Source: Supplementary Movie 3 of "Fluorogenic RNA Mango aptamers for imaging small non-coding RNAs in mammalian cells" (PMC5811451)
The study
The authors select new Mango aptamers, short RNA tags that make the dye TO1-Biotin fluoresce when they bind it, and test them as labels for small non-coding RNAs in fixed and live human HEK293T cells.

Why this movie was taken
It is part of the live-cell test. Human 5S ribosomal RNA carrying Mango III in an F30 folding scaffold (5S-F30-Mango III) was made in vitro, pre-mixed with TO1-Biotin (two dyes per RNA) and transfected into the cells with a lipid reagent. Yellow is TO1-Biotin signal; blue is EBFP2-H2B, a fluorescent histone expressed from a plasmid to show the nuclei. Red, blue and green overlays are software tracks, each following one selected yellow spot; the small blue track is not the histone signal. Single panel, wide-field microscope, 37 °C. One frame every 200 ms, 100 frames, about 20 s; the printed clock runs from 00:00 to 00:19. Scale bar 10 µm.

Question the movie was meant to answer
How does the tagged RNA signal behave over time in live cells, and do the tracked spots differ from one another?

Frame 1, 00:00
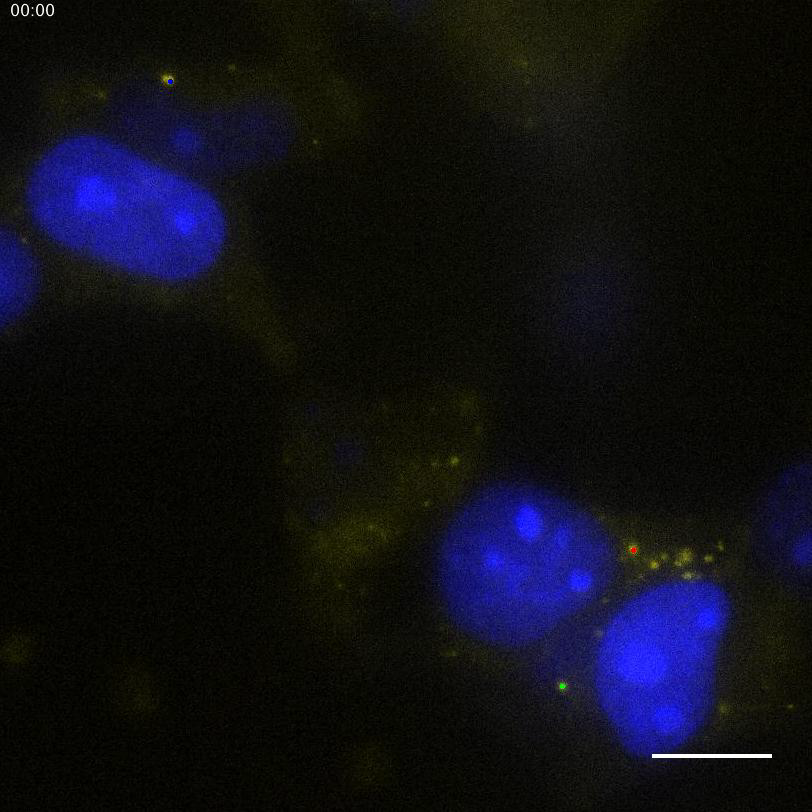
These HEK293T cells have taken up human 5S rRNA made outside them, each copy carrying a Mango III tag that makes TO1-Biotin fluoresce. Normally Pol III transcribes 5S in the nucleus, and the RNA joins ribosomal proteins and enters the large ribosomal subunit in the nucleolus; some human 5S is also reported to reach mitochondria (PMC6005506). Here the RNA arrives from outside by lipid transfection, so it probably enters through endosomes and must escape before meeting those partners. The movie asks how the resulting foci move over seconds: free diffusion, confinement or motor-driven transport.

At the start, the TO1-Biotin signal is mostly cytoplasmic: a cluster of foci sits beside the two neighbouring lower nuclei, others are scattered, and a faint haze fills some cells. The companion control, 5S without Mango, shows a similar haze but only dim foci, so much of the haze is probably not tagged RNA while the bright foci probably are. No clear foci lie over the nuclei, though strong histone signal could hide weak ones. EBFP2-H2B outlines smooth interphase nuclei with bright internal patches, perhaps dense chromatin or overexpressed histone in nucleoli.

Of the tracked foci, one borders the perinuclear cluster, one is isolated near the same nuclei, and one, near the upper cells, belongs to a close pair that overlaps at this resolution. Each could be an RNA-protein particle, an organelle-bound RNA or an endosomal cargo; one frame cannot tell.

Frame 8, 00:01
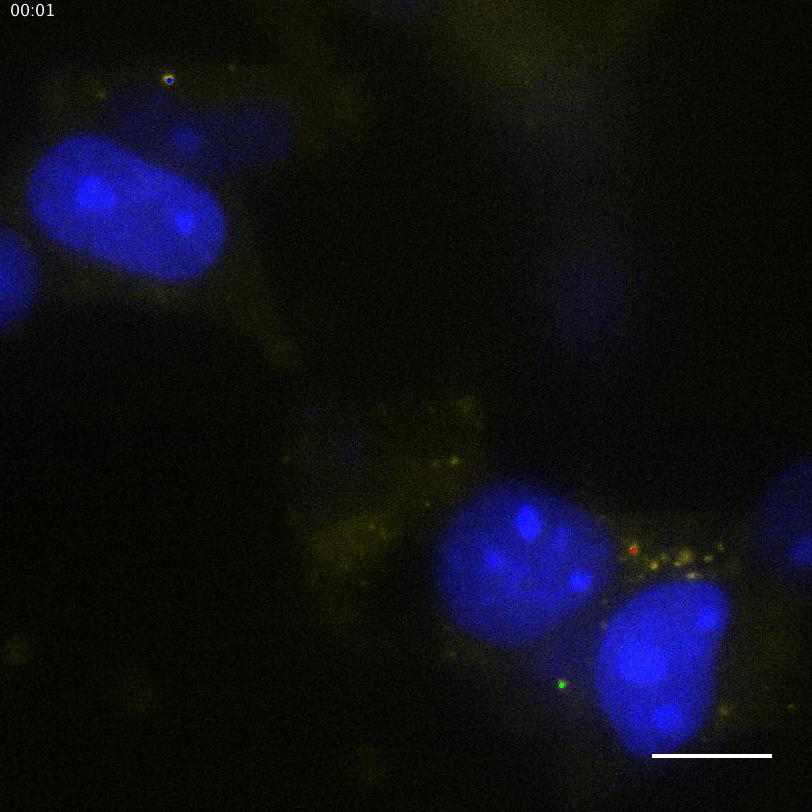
Over this first second or so, most TO1-Biotin foci stay almost where they were, which argues against free RNA. A lone tagged 5S of this size should diffuse micrometres within 200 ms and blur into haze. Instead, all three tracked foci jitter by only about 0.2 µm or less, close to what localisation error could give, and none makes a directed run. Each bright focus is therefore probably many RNAs held together, either in an endosome or lipid-RNA complex or in a large or anchored RNA-protein assembly; slow movement alone cannot separate these.

One small untracked focus already behaves differently. It glides steadily about 0.7 µm along the edge of the lower nucleus, toward the gap between the two nuclei, at roughly 0.5 µm/s. That is slow enough for motor transport or a loosely tethered particle, while a second faint focus in the gap stays fixed, as does the perinuclear cluster. The three tracks do not yet differ clearly. Haze and foci both dim by about 7–8%, as expected if TO1-Biotin bleaches everywhere, so this is not evidence of RNA loss. The nuclei are unchanged.

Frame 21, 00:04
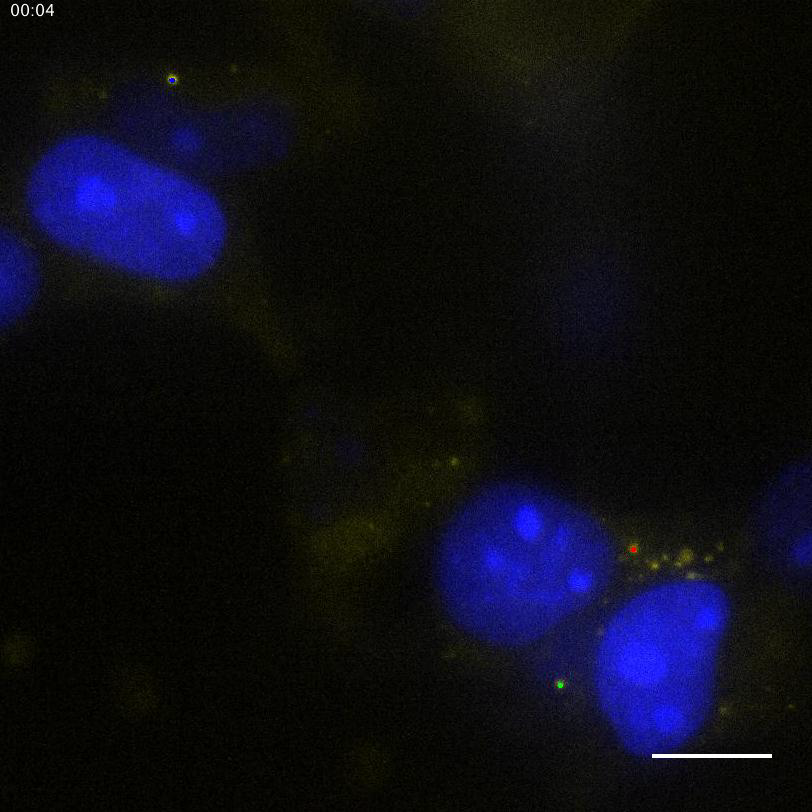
Most of the foci remain held in place over these few seconds, but the small untracked focus beside the lower nucleus now reverses. It finishes its glide toward the gap between the nuclei, about 1 µm from where it began, then runs back roughly 0.9 µm along the same edge within about 1.2 s and stops near its starting place. Returning along its own path at nearly 1 µm/s fits an endosome pulled by opposing motors on one microtubule; vesicles carrying both dynein and kinesin reverse in this way (PMC10662051). A particle loose in a narrow channel beside the nucleus could also do so.

The tracked focus in the upper cell drifts about 0.3 µm while overlapping its partner so closely that the pair looks like one round spot. Its two fainter neighbours shift only about 0.1 µm in the same direction, so cell movement explains little of this drift, and the nuclei show no stage drift. The focus bordering the cluster barely moves and the isolated one shifts only 0.1–0.2 µm, so the tracks still give little evidence of different RNA behaviour.

Haze and foci keep dimming in proportion, as expected of dye bleaching.

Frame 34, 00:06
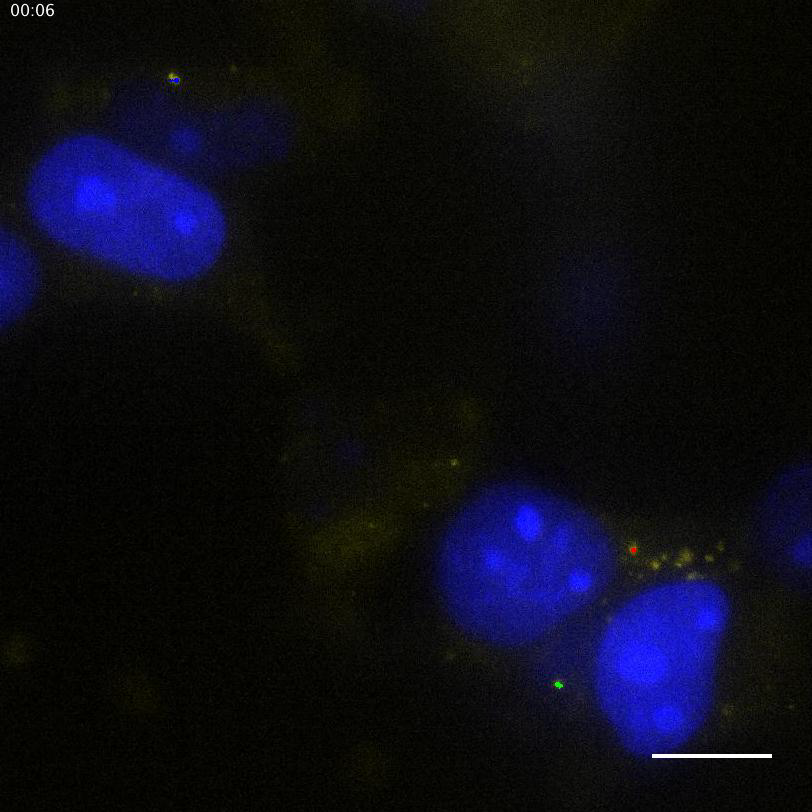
Most TO1-Biotin-bright foci remain confined, but the small untracked focus beside the lower nucleus runs again. It keeps still for about the first second, then slides roughly 1.3 µm along the nuclear edge within about 1.4 s, again toward the gap between the two nuclei. It thus retraces the line it has already travelled in both directions, and it dims and blurs briefly at its fastest, near 1 µm/s. Pausing, running and reusing one path strengthen the case for motor transport, perhaps of an endosome carrying the RNA, although passive sliding in a narrow channel is still possible. Neither the motor nor the microtubules are visible.

The three tracked foci still travel much less. The one bordering the cluster stays put, and the isolated one shifts 0.1-0.2 µm. The upper one shifts 0.3-0.4 µm mainly because it separates from its partner: the round spot resolves into two foci about 0.5 µm apart, while their common centre moves only about 0.15 µm. They could be two carriers briefly stacked in depth and now side by side. The tagged RNA therefore seems to occupy mostly tethered carriers, with occasional mobile ones.

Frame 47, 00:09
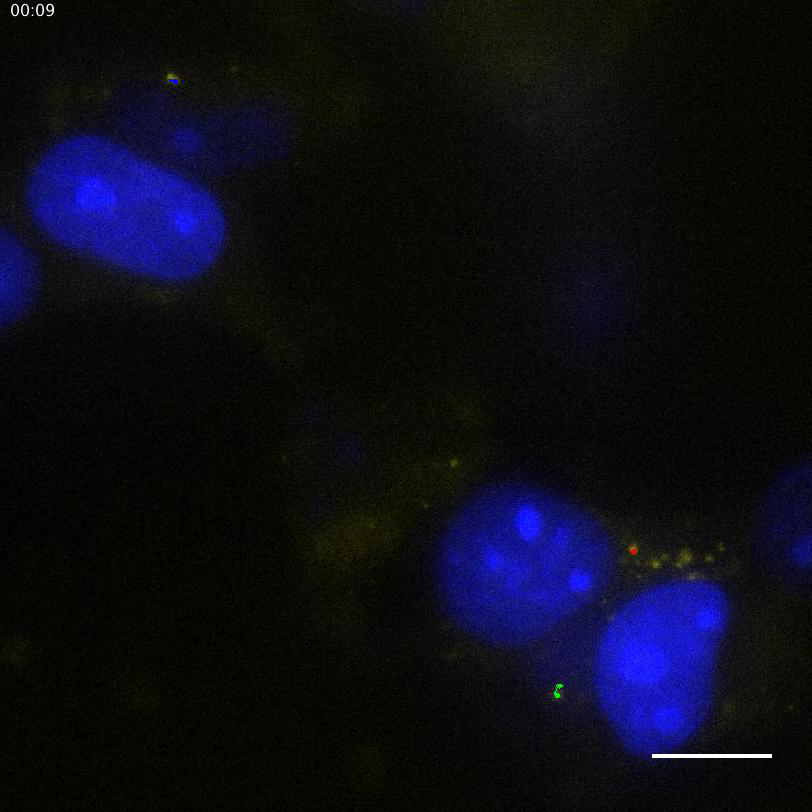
The isolated tracked focus beside the lower nuclei now breaks from its confinement, so the three tracks clearly differ for the first time. It jitters in place for about the first second, then shifts roughly 0.6-0.7 µm, away from the perinuclear cluster, within about 0.6 s. For the rest of the interval it lingers at the new site, creeping perhaps 0.1-0.2 µm further. Its track therefore shows two compact patches joined by a short link, unlike steady diffusion.

The average speed, about 1 µm/s, fits a brief motor-driven run, perhaps of an endosome holding many tagged RNAs. A release from one tether and capture at another would look similar, and one short step cannot decide.

The cluster and nuclei keep their positions, so stage drift is not the cause. The cluster-border focus stays confined, and the upper pair moves only about 0.1 µm with its two members still side by side. The focus that shuttles along the nuclear edge creeps another 0.5 µm toward the gap over about 2 s, then turns back by about 0.3 µm. Confinement thus seems switchable for some carriers.

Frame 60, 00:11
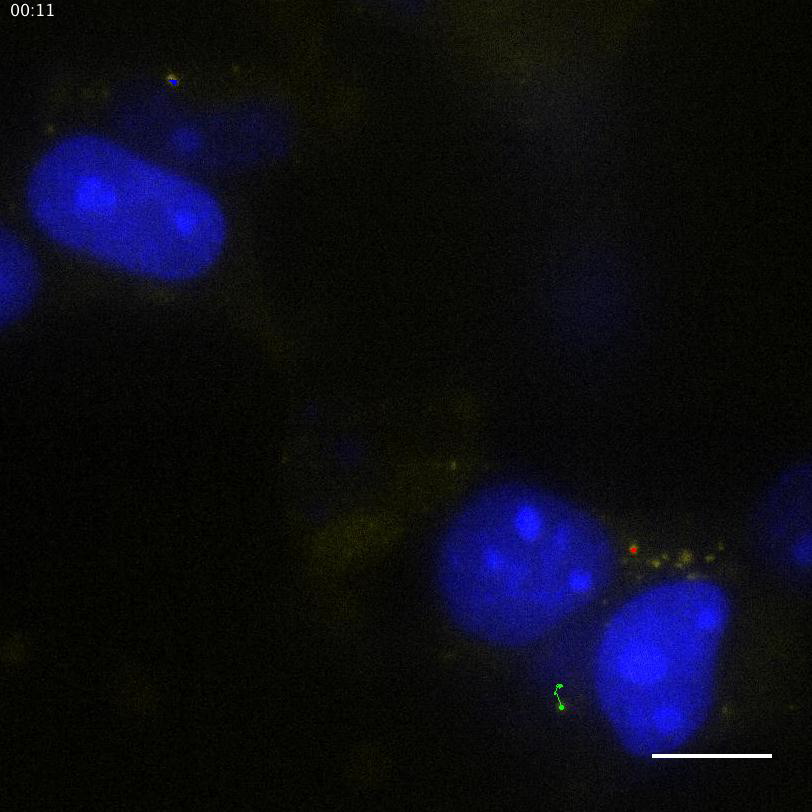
The isolated tracked focus makes a second and longer step, so its movement is now clearly intermittent. It travels about 1 µm further from the perinuclear cluster in roughly the first second, then stays within about 0.1-0.2 µm of its new site. The step turns by about 45° from the first, so the two do not lie on one straight track. Stop-and-go movement at about 1 µm/s is characteristic of lipid-nucleic acid complexes carried on microtubules in other cells (PMC4863168), and cargo can bend or switch between filaments. Successive releases and recaptures, each in a new direction, fit the turn equally well.

The small focus beside the lower nucleus now slides back about 0.7 µm along the nuclear edge, away from the gap, fastest in the first half-second. This is its third reversal, while the separate faint focus in the gap stays fixed.

The cluster-border focus and the upper pair remain confined, so this contrast is not drift. A faint focus also becomes visible beside the upper nucleus, sharpening from a blur, so it probably enters the focal plane.

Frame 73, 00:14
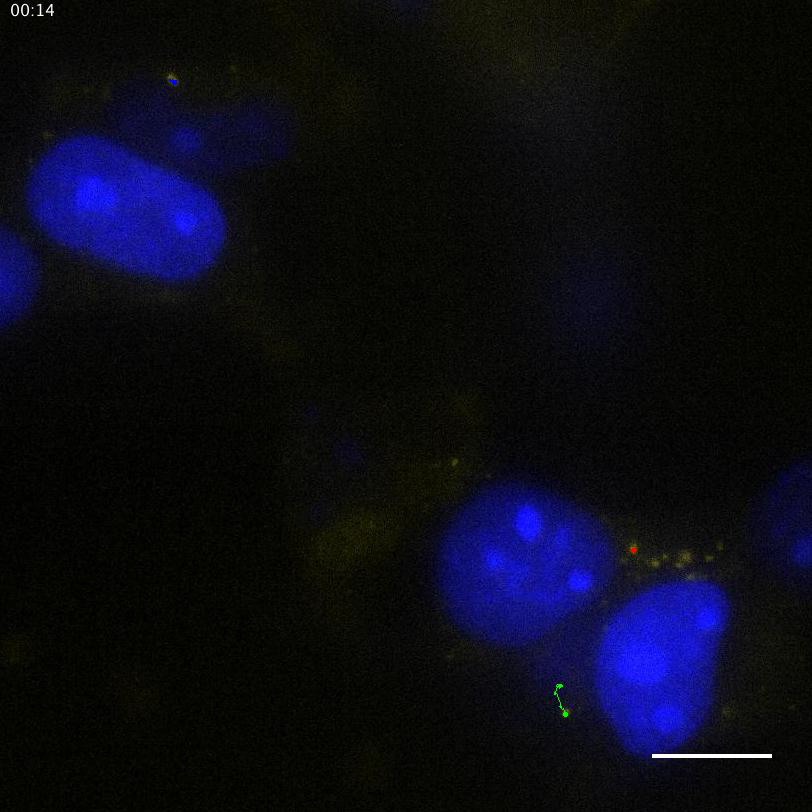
The isolated tracked focus makes a third short advance, so its carrier again alternates between pausing and moving. It creeps by less than 0.2 µm for about the first second, shifts roughly 0.5 µm within about the next second, then nearly stops, for a total of about 0.7 µm. This advance is close in direction to the second. The carrier has now moved about 2.4 µm from its starting site, and each advance has increased its distance from the perinuclear cluster. Run-and-pause transport is a good reading, but three steps are too few to exclude random recapture. If microtubules there radiate from near the cluster, outward travel would suggest kinesin, but neither the tracks nor their polarity are visible.

The cluster-border focus and the upper pair stay confined while the nuclei hold position, so carrier behaviour really differs. The untracked focus beside the upper nucleus shifts about 0.5 µm closer to it, too little to tell transport from jostling. The focus that shuttled along the lower nucleus settles about 0.3 µm further back from the gap and then rests. It is dim, but no more than bleaching would explain, so it is probably still the same carrier.

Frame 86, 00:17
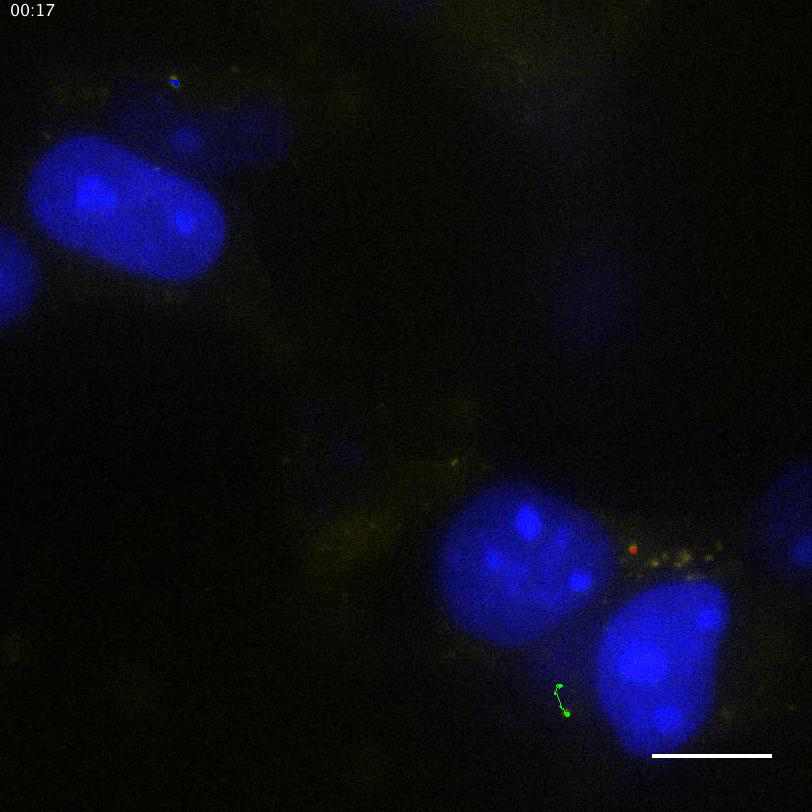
The isolated tracked carrier now pauses, so its outward travel is intermittent rather than a sustained run. It stays within roughly 0.2 µm of where its third advance ended for the whole interval of about 2.5 s, slipping back slightly and recovering. A free particle would be expected to wander further, which suggests that something holds it: perhaps a microtubule-bound but stalled motor, opposing motors in balance, or a tether to actin or another organelle. In other cells, pauses of vesicles are often motor-engaged rather than passive (PMC12937800). The movie shows none of these, and a captured passive particle would look the same.

The cluster-border focus stays confined. The upper pair shifts about 0.2–0.3 µm and turns slightly as a unit while its fainter neighbour hardly moves, so it still looks like local jostling rather than a run. A faint TO1-Biotin focus sharpens at the edge of the upper nucleus during about the last second, probably by moving into focus. Wide-field overlap cannot show whether it is above, below or inside the nucleus, so this is not evidence of nuclear import.

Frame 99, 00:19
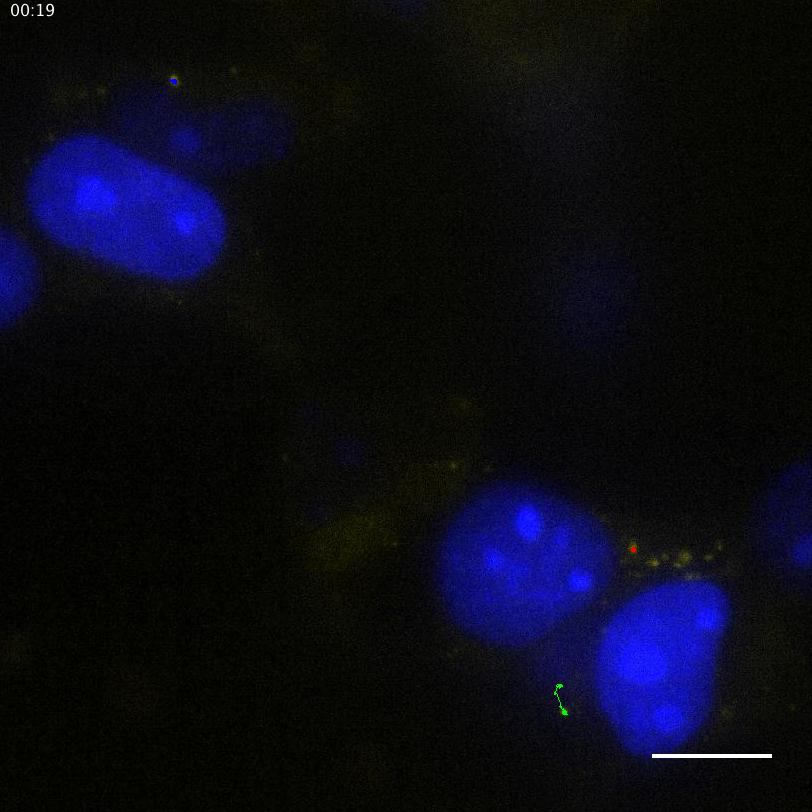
The isolated carrier stays parked at the end of its outward travel, so the movie ends on a pause of about 5 s. It settles back perhaps 0.2 µm toward its starting side, barely above its usual jitter, so a loose tether or opposing motors in balance fits better than a rigid hold.

The cluster-border focus and the upper pair remain confined while the nuclei hold position, and the focus that shuttled along the lower nucleus stays at rest. The faint focus at the edge of the upper nucleus blurs and disappears within about a second. It was visible for only about 2 s in all, as expected of a particle crossing the focal plane, and gives no support for nuclear import.

Over 20 s, the tagged 5S signal therefore divides into mostly tethered foci and at least two intermittently mobile carriers, probably endosomes or large RNA assemblies. The difference may reflect the carrier rather than the 5S RNA itself. Haze and foci have both fallen to roughly 60% of their starting signal, so bright foci outlast the haze only because they began brighter. Mango III–TO1-Biotin permits tracking over this period, but these frames cannot show whether the RNA has reached the cytosol.

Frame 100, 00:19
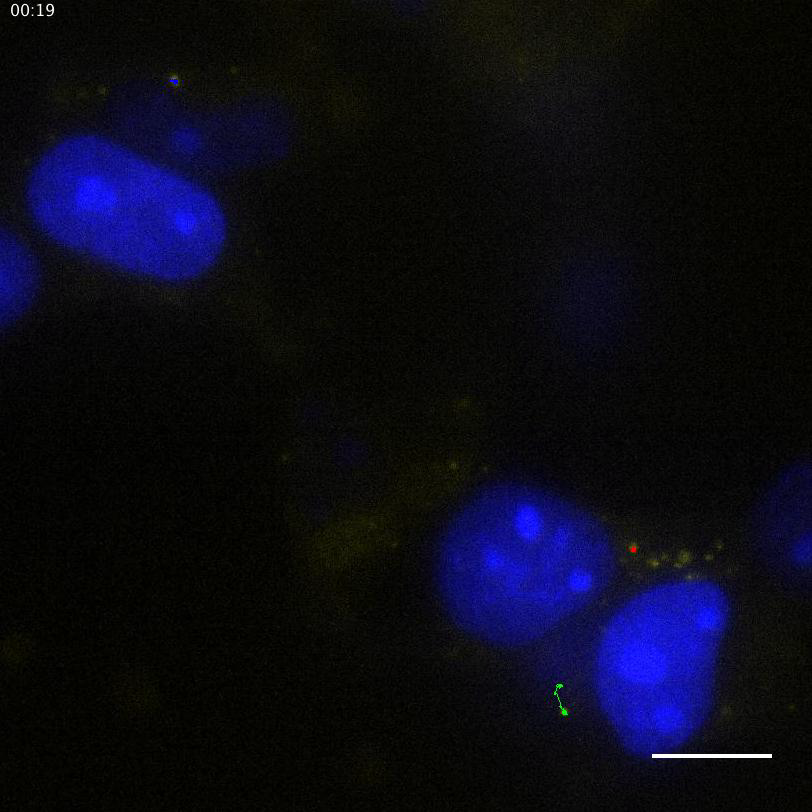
Within this last fraction of a second, the system does not visibly change. The isolated carrier stays parked, the cluster-border focus and upper pair stay confined, and the nuclei hold position. Small differences in the faint TO1-Biotin foci are no larger than frame-to-frame noise, so they show neither RNA release nor breakdown. So short an interval only confirms that the carrier's final state is a pause, not whether a stalled motor or a tether holds it.

The completed track ends about 2.2 µm from its start. Roughly 1.5–1.6 µm of this increased the carrier's distance from the centre of the perinuclear cluster, and the rest ran alongside the neighbouring nucleus. Its travel is therefore mostly outward but oblique. Run-and-pause motion remains a reasonable reading, but motor type and direction along a microtubule cannot be inferred without seeing the microtubules or the centrosome.

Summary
HEK293T cells take up 5S rRNA tagged with Mango III, which makes bound TO1-Biotin fluoresce. Lipid-transfected RNA usually enters through endosomes, so the foci are probably endosomes, lipid-RNA complexes or large RNA-protein assemblies. They move too slowly to be single free RNAs, which would blur into haze within 200 ms.

Most cytoplasmic foci stay confined throughout, including the group between the two lower nuclei. One small untracked focus shuttles along a nuclear edge from the start, over nearly 2 µm and at up to about 1 µm/s, reversing three times before it rests at about 00:13. Between about 00:07 and 00:14, the isolated tracked focus makes three short advances of about 0.7, 1.0 and 0.5 µm separated by pauses, turning by about 45° after the first, and ends about 2.2–2.4 µm from its start. It then stays parked until 00:19, slipping back about 0.2 µm. This resembles intermittent motor transport, though release and recapture also fit. Haze and foci dim together to roughly 60%, consistent with bleaching, and the nuclei hold position.

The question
The tagged RNA remains largely in discrete cytoplasmic foci for 20 s, and the tracked foci do differ. The cluster-border focus jitters within about 0.2 µm. The upper one, a member of a close pair, wanders about 0.5 µm as the pair shifts, separates and turns. The isolated one stays confined at 00:04, has advanced by 00:11 and is parked from 00:17 to 00:19. The authors' caption calls these static, slow localized and fast directed. Stationary neighbours and nuclei rule out stage drift.

The movie answers the question partly: the difference in motion is clear, but its mechanism is not. Three selected spots cannot give the fraction of each behaviour, and three advances are too few to prove direction. The companion control, 5S without Mango, shows similar haze but only dim foci, so the bright foci probably need the tag, unless display scaling differs. Without endosome or microtubule markers, motion cannot be assigned to 5S RNA itself, nor can cytosolic release be shown. Lipofectamine-DNA complexes in CHO cells moved mostly by Brownian motion, with about a quarter directed (PMC4863168), so a mixture is not surprising.

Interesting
1. The foci between the lower nuclei keep their arrangement throughout. They could be late endosomes or lysosomes gathered near a centrosome, holding RNA that has not escaped. I am moderately sure of the confinement but unsure of the compartment. Rab7, LAMP1 and centrosome markers, plus nocodazole, would test this.

2. Two carriers show more than confinement or drift. The nuclear-edge focus retraces one line in both directions, as vesicles bearing dynein and kinesin do (PMC10662051), and the upper pair, unresolved near 00:04, separates to about 0.5 µm and then turns together, perhaps as two docked carriers. The motion is clear; its cause is a guess. Two-colour imaging with tubulin and Rab5 or Rab7, and optical sections, would test both.

3. No lasting focus appears over the nuclei, although endogenous 5S joins ribosomes in nucleoli. Delivered RNA may be trapped or import may be slow. Confidence is low, because 20 s is short and dim nuclear signal could be hidden. Imaging for hours with a nucleolar marker, alongside microinjected cytosolic RNA, would test this.

